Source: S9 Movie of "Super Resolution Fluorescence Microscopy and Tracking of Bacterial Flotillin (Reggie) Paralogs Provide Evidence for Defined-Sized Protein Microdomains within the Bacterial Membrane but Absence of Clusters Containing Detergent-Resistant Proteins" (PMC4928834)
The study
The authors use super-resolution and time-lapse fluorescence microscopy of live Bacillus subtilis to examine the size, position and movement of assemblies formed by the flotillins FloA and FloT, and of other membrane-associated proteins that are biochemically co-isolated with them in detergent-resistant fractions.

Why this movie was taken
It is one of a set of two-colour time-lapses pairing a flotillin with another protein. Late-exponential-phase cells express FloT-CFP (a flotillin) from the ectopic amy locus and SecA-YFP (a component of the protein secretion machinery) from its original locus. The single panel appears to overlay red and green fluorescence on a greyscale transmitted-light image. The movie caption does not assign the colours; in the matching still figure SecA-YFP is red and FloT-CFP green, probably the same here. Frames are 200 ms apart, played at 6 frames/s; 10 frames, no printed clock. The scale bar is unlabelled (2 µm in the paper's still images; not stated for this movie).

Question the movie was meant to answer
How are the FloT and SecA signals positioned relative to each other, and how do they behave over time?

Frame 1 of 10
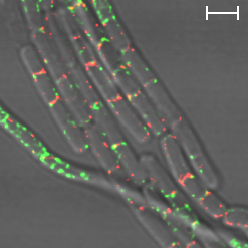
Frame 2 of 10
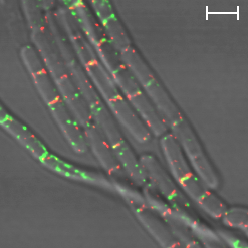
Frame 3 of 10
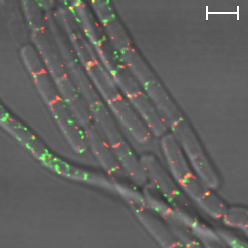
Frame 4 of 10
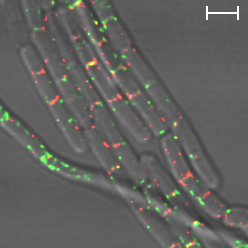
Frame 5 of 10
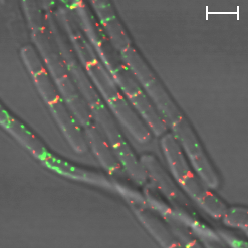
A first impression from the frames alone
FloT and SecA share septal addresses but are not detectably positioned together at any one moment. Seen: FloT appears on, beside and off septal SecA from frame to frame while SecA stays. Measured earlier in this analysis: SecA overlaps FloT from the same frame no more than FloT from other frames (about 20% around septa and 9% elsewhere in both cases), yet well above displaced channels (2-4%). Established: both proteins are co-isolated in detergent-resistant fractions. Inference: co-isolation and static overlap may reflect a common neighbourhood rather than a stable shared assembly. Brief contacts are still possible, and sequential exposure of the channels could hide real pairs.

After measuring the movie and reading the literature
FloT and SecA share sites, rarely moments
In one 10-frame movie of living bacteria, the flotillin FloT and the secretion motor SecA light up the same places but overlap almost no more in the same frame than in mismatched frames; because SecA hardly moves at most of these places, this does not show that the two never bind there.

Flotillins have been proposed to gather membrane proteins, including the secretion motor SecA, into platforms. A joint moving assembly should overlap more within a frame than between mismatched frames.

The limit comes first. At septa SecA barely moves, and frame swapping cannot separate docking from a shared address: artificially placing 40% of septal FloT foci on SecA raised the signal only to z 1.6. Membrane marker and crosslinking tests cannot be run on this movie.

What is seen is one movie of 10 frames. SecA forms persistent bands and fixed spots; FloT comes and goes on and beside them. FloT covers 21.7% of septal SecA in the same frame and 22.0% in swapped frames, and 9.7 versus 9.3% elsewhere. Same-frame overlap is higher in 7 of 18 static patches and lower in 10, significant in none. Mobile SecA shows no excess (z 0.6), where 5% artificial pairing gives z 5.1. FloT with NfeD2 is strongly paired by the same statistic (z 7.4). So the first reader's numbers hold, and a substantial moving FloT-SecA assembly is unlikely here.

Several results pull the other way. Of 1128 SecA foci, 216 have FloT within 2.5 px against 200 expected; the excess is positive at all seven radii, with family-wise p 0.06. A few thresholds give uncorrected p of 0.04-0.05. Off septa, FloT foci on SecA stay in place to the next frame more often, 28 of 79 against 108 of 441 (p 0.03). FloT is denser on the SecA patch than in the same plane just beyond it in 17 of 18 patches, so a merely septal neighbourhood does not fully account for the overlap. FtsH with either flotillin shows some same-frame excess, so the null is not general to these pairs.

The source paper already reports independent movement, no co-migration beyond two frames, and the possibility that domains merely pass each other; S6E Fig appears to show this same field. I found no chance baseline there. The addition is that most of the published 22% survives frame swapping, which weakens, but does not refute, its statement about sub-second interactions. Its line-by-line scanning, about 2.5 ms between channels, largely answers the first reader's worry about sequential exposure. Earlier work co-isolates SecA with FloT, and other work finds slow or immobile SecA.

Verdict: the observation is sound for this movie; 'common neighbourhood' is only inferred, with docking at static SecA nearly as likely. Next would be a membrane marker, longer movies and crosslinking.

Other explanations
1. Repeated docking of FloT at static SecA sites, about 40%. For: on-patch enrichment in 17 of 18 and the off-septal survival difference. Against: no covariation in time; on-septum FloT survival (0.40 at lag 1) does not fall with lag (0.47 at lag 5), which fits local density or revisiting rather than holding. Not excluded.
2. Brief encounters slightly above chance, a few per cent of foci, about 35% (may coexist). For: positive excess at all seven radii and several uncorrected p<0.05. Against: family-wise p=0.06, residual correlation 0.009.
3. Geometry, a contributor, about 35%: an edge-on septum is a double membrane that raises both signals. Weakened by the in-plane comparison; untested with a membrane marker.
4. Colour bleed-through, under 5%: bright SecA patches often lack FloT (patch 30 occupancy 0.01); no residual correlation.
5. Pairs hidden by sequential exposure, under 5%: Methods describe line-by-line YFP then CFP scanning, 2.5 ms apart; use for S9 is inferred. S10 shows pairs are detectable.

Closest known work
Nearest: PMC4928834 (source, opened). Same: FloT and SecA mostly separate, independent, no lasting co-migration. New here: a frame-swapped baseline, injection power, and the finding that most of the roughly 20% overlap survives swapping.
PMC4409396 (opened, passages): SecA and SecDF were found in association with FloT but not FloA, and static Pearson values are used for other pairs; points towards real association and has no swap control in those passages.
PMC4918944 (opened, passages): B. subtilis SecA hotspots last 3-12 s and bind immobile structures; explains static SecA.
PMC10930709 (opened, passages): 37% low-mobility SecA, confined at periphery, poles and future division sites.
PMC7360373 (opened, passages): flotillins act through membrane fluidity rather than protein complexes; compatible with a shared environment, no FloT-SecA imaging in those passages.
PMC4312047, PMC3551649: search openings only.

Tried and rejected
Holding of FloT by septal SecA: survival flat with lag, not supported. Pixel correlation within patches between SecA brightness and FloT occupancy: mean 0.19, range -0.45 to 0.70, n=18, inconclusive. Off-septal survival on SecA: 28/79 vs 108/441, p=0.03, gone by lag 3 (0.22 vs 0.22), uncorrected; counts against pure chance meeting. Pure septal-plane geometry: not supported by the in-plane comparison. Bleed-through, drift and repeated frames rejected. A check printed mis-normalised swap percentages for movies not 10 frames long; the a check values replace them.

